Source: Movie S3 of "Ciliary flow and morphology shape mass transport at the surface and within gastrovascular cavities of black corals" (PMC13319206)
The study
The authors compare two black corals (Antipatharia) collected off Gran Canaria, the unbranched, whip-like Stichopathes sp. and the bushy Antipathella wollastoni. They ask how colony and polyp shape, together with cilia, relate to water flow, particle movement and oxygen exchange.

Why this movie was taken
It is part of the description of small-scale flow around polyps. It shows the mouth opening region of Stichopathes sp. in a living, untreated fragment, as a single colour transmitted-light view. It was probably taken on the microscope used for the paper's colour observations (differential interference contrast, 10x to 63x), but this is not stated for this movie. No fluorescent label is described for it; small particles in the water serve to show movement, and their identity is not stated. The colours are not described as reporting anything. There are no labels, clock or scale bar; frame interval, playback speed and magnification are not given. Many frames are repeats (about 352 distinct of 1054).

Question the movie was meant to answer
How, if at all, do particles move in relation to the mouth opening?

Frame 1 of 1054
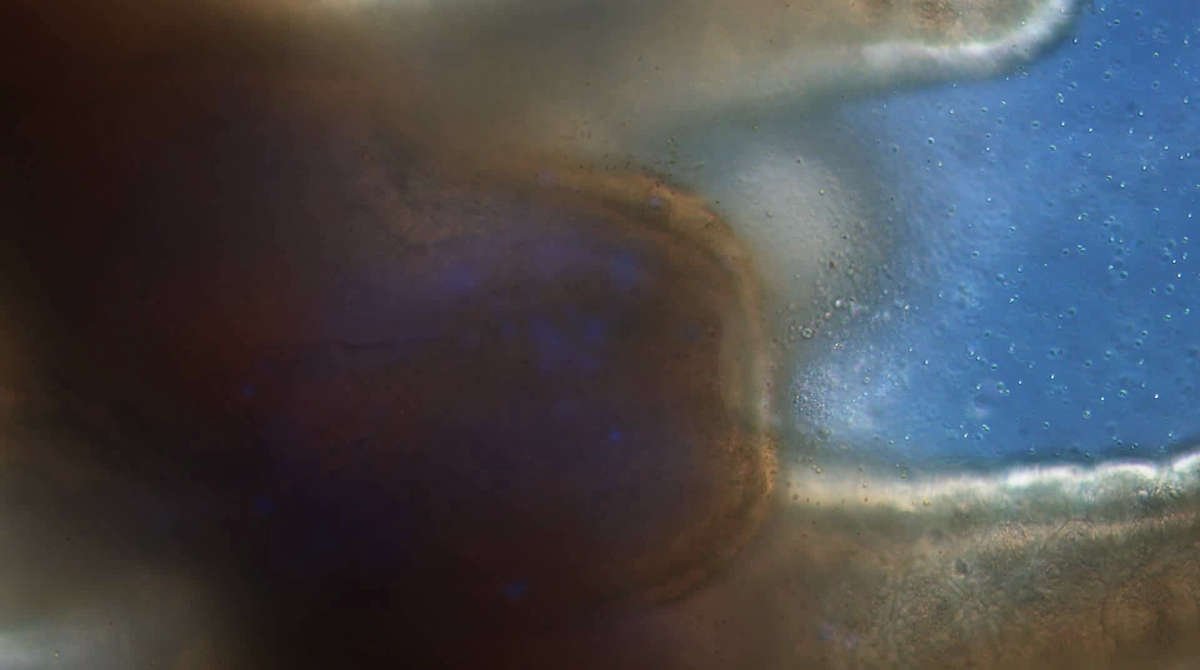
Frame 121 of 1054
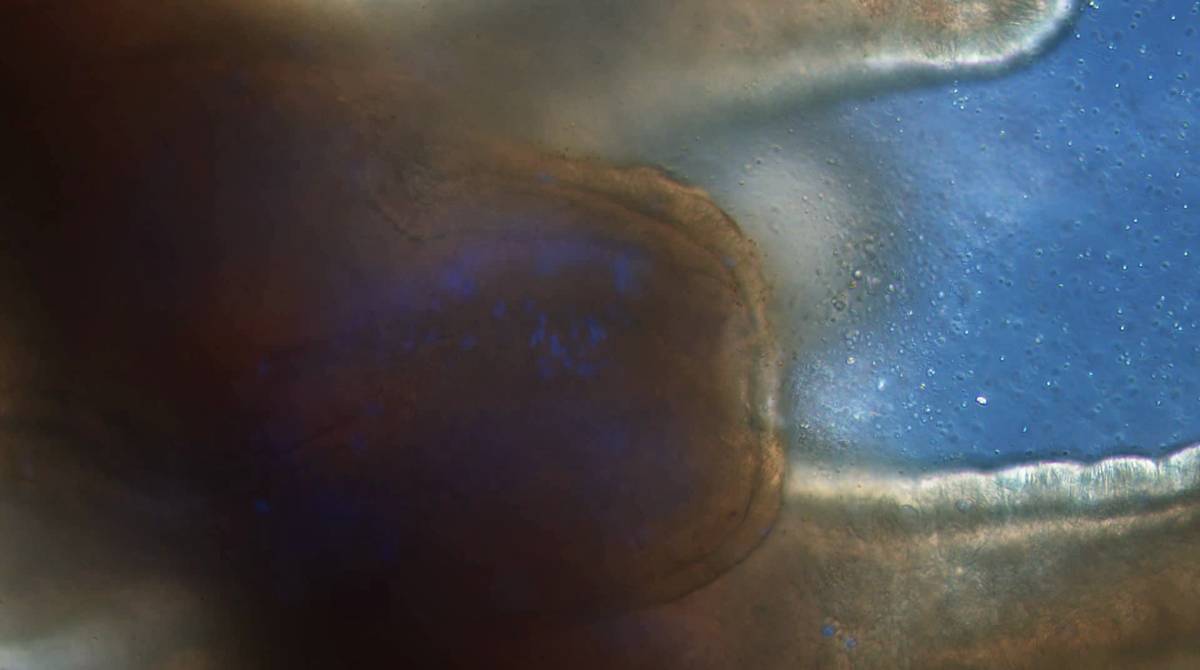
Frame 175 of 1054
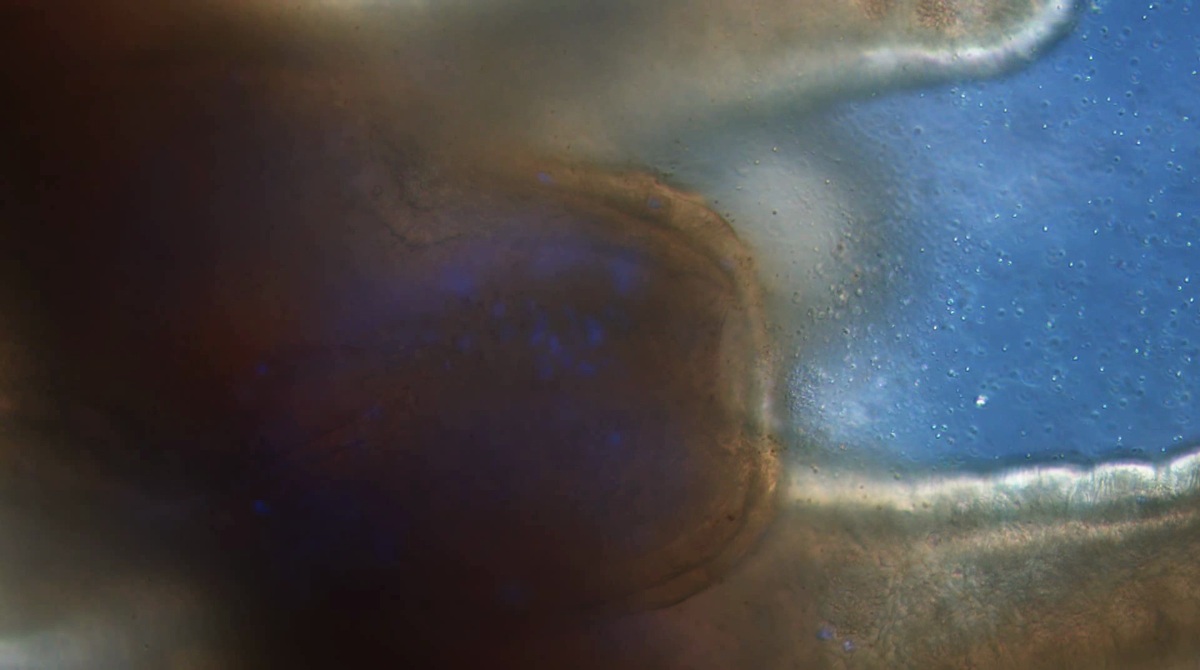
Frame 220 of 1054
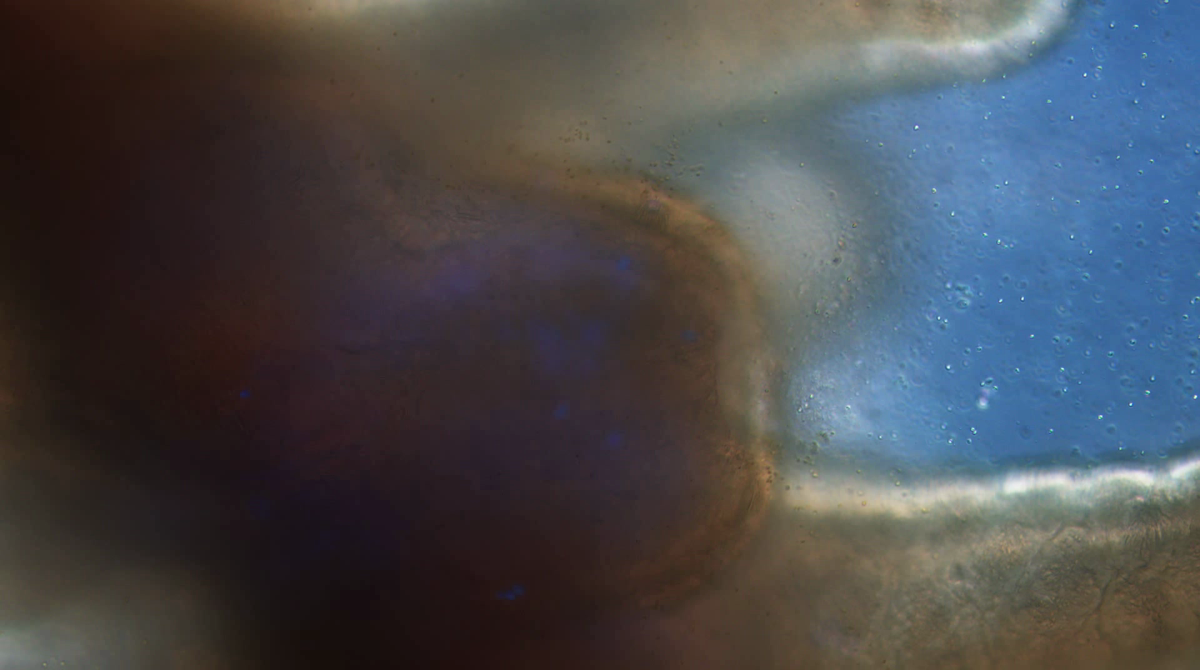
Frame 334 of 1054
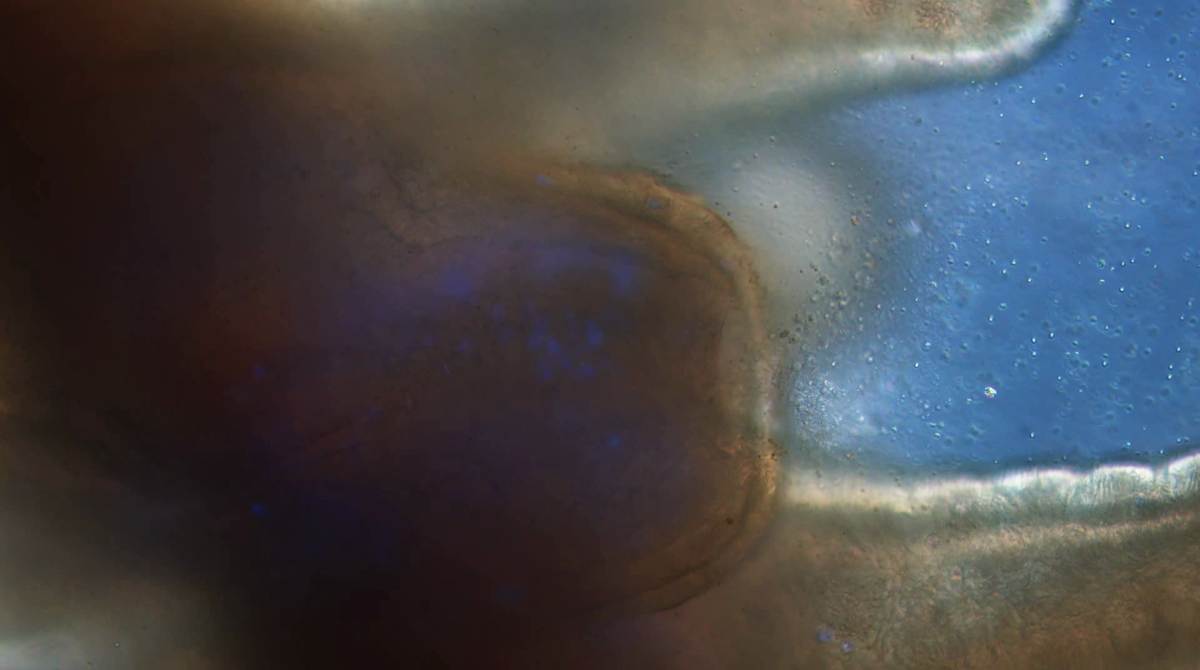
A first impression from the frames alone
The polyp releases material from one fixed outlet in bouts: fade, lull, surge, long trickle. Seen: grains slow by about frame 100, nearly stop until about 220, resume at about 230, fan out strongly from about 365 to 580, then continue at a lower rate with separate groups to the end. The cone and tentacles show no matching contraction. Inference: the mouth works as an intermittent exhaust, so its exchange with the water would not be described by one steady ciliary flow rate. Pharyngeal cilia changing their drive, slow pressure on the gut cavity, a lip valve, or transport from neighbouring polyps through the shared gut could each produce it. With only one surge and no clock, a rhythm cannot be claimed.

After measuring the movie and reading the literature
One coral mouth jet starts abruptly, then fades
In one black-coral polyp, filmed once, a weak leak of particles at the mouth rim became, within about 50 video frames, a jet several times faster that then slowly weakened, with no large visible squeeze of the parts of the polyp in view; the cause is unknown.

This rests on one polyp, one movie and one strong surge. The tests that would name a cause (lip aperture, cilia blocked, muscle relaxed, neighbouring polyps) could not be run, and no other opened movie shows a mouth at usable scale (0 of 5).

The authors show the movie as evidence that particles can leave the mouth of Stichopathes. The first reader saw a fade, a lull, a surge and a trickle. The surge is real. Until about frame 365 grains in the plume drift at about 1 px per six file frames. From about 368 the same grains accelerate together to about 7 px at mid-plume and 10 px nearer the rim by 400-420, then slow to about 60% of the mid-plume peak by 570. Streaks are continuous, so this is not a cut. The early fade is also real: near-rim speed drops three-fold over frames 20-80 at unchanged focus.

Other parts are weaker. Refocusing spans most of 100-290 and recurs after 580, so the length of the lull and the fall at 580-600 cannot be trusted, and several later small maxima overlap it. The surrounding water is not a clean control: the upper-right patch hardly changed, but the lower-right patch nearly doubled in speed, starting before the surge.

The outlet is not fixed in extent. Early on, only the upper corner of the rim emits, while grains at the lower rim stand still or creep inward. The lower rim turns outward at 350-366, just before the jump, and more than 100 px of rim emits at 366-386. Width alone does not explain speed, though: at 440-568 the jet is fast while the lowest rim is slow, and at 870-1020 outflow is broad but slow. Movement inside the lip rises at onset, but also during refocusing.

No large contraction accompanies the surge: cone and rim shift by about 1 px or less, including a small shift at 348-358 that could be refocus or real movement. A change at the lip releasing fluid already under drive is my best guess at 0.4; a pressure pulse from tissue out of view is close behind. Ciliary switching, plug clearance and outside flow remain possible.

The paper reports occasional ejection; its Fig. 3 projections discard time, and a reviewer's question on alternation got no time course. Infected Pocillopora expels mucus in episodes, with polyp contraction. What is left as new is the time course of one unprovoked ejection in a black coral. Timed, fixed-focus recordings of several mouths would test it.

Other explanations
1) Pressure pulse from contraction out of view (gut wall, actinopharynx, or neighbouring polyp through the shared gut), probability 0.3. For: sudden start and slow decay; shift of up to 1 px at 348-358. Against: no matching displacement above about 1 px in frame; only one cone visible.
2) Change of pharyngeal ciliary drive, 0.13. For: cilia on mouth wall and interior (paper); lower-rim grains went from slow inward drift to outward. Against: abrupt several-fold jump; cilia unresolved.
3) Clearing of a grain or mucus plug, 0.07. For: grains near the lower rim hardly moved until 350 and were swept out at 366-386. Against: low persistence (about 0.1-0.4 over 30 frames) and similar grains again at 650-720.
4) Changed ambient or external ciliary flow, 0.05. For: lower-right patch sped up from about 330-340. Against: speed rises toward the rim (r75 above r110 above r150), as from a source there.
5) Artefact of focus, compression or playback: about 0.05 for the surge; about 0.5 for the exact timing of the lull and the post-580 drop.

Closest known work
Nearest opened: PMC6462045, Pocillopora challenged with Vibrio repeatedly spews mucus from the mouth. Same: episodic mouth expulsion in a coral. Differs: pathogen-triggered, with repeated polyp expansion and contraction. Source PMC13319206 (opened): same movie, occasional ejection, no time course. What is left as new: the time course of one unprovoked ejection in a black coral, with abrupt onset, slow decay and changing outlet extent. PMC13488293 (opened): fluctuating gut-cavity oxygen under constant light, no mouth flow in the passages read. Abstract only: PMC4659590 (hydroid internal flow), PMC7200650 (Porites vortices). Older literature on anemone and coral mouth opening is mostly outside this search.

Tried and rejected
Splice or playback change: rejected for the surge (continuous streaks; upper-right speed little changed). Focal-plane change: rejected as sole cause at 350-420; accepted as a confound at 100-290 and 580-780. Rigid plug: weakened by low patch persistence. Outlet width as the control of jet speed: not supported after 440. Rhythm: not claimable from 1 surge without a clock. Repeat in other movies: 0 of 5 suitable. Not run: lip aperture, particle counts as flux, and any test separating cilia from muscle.

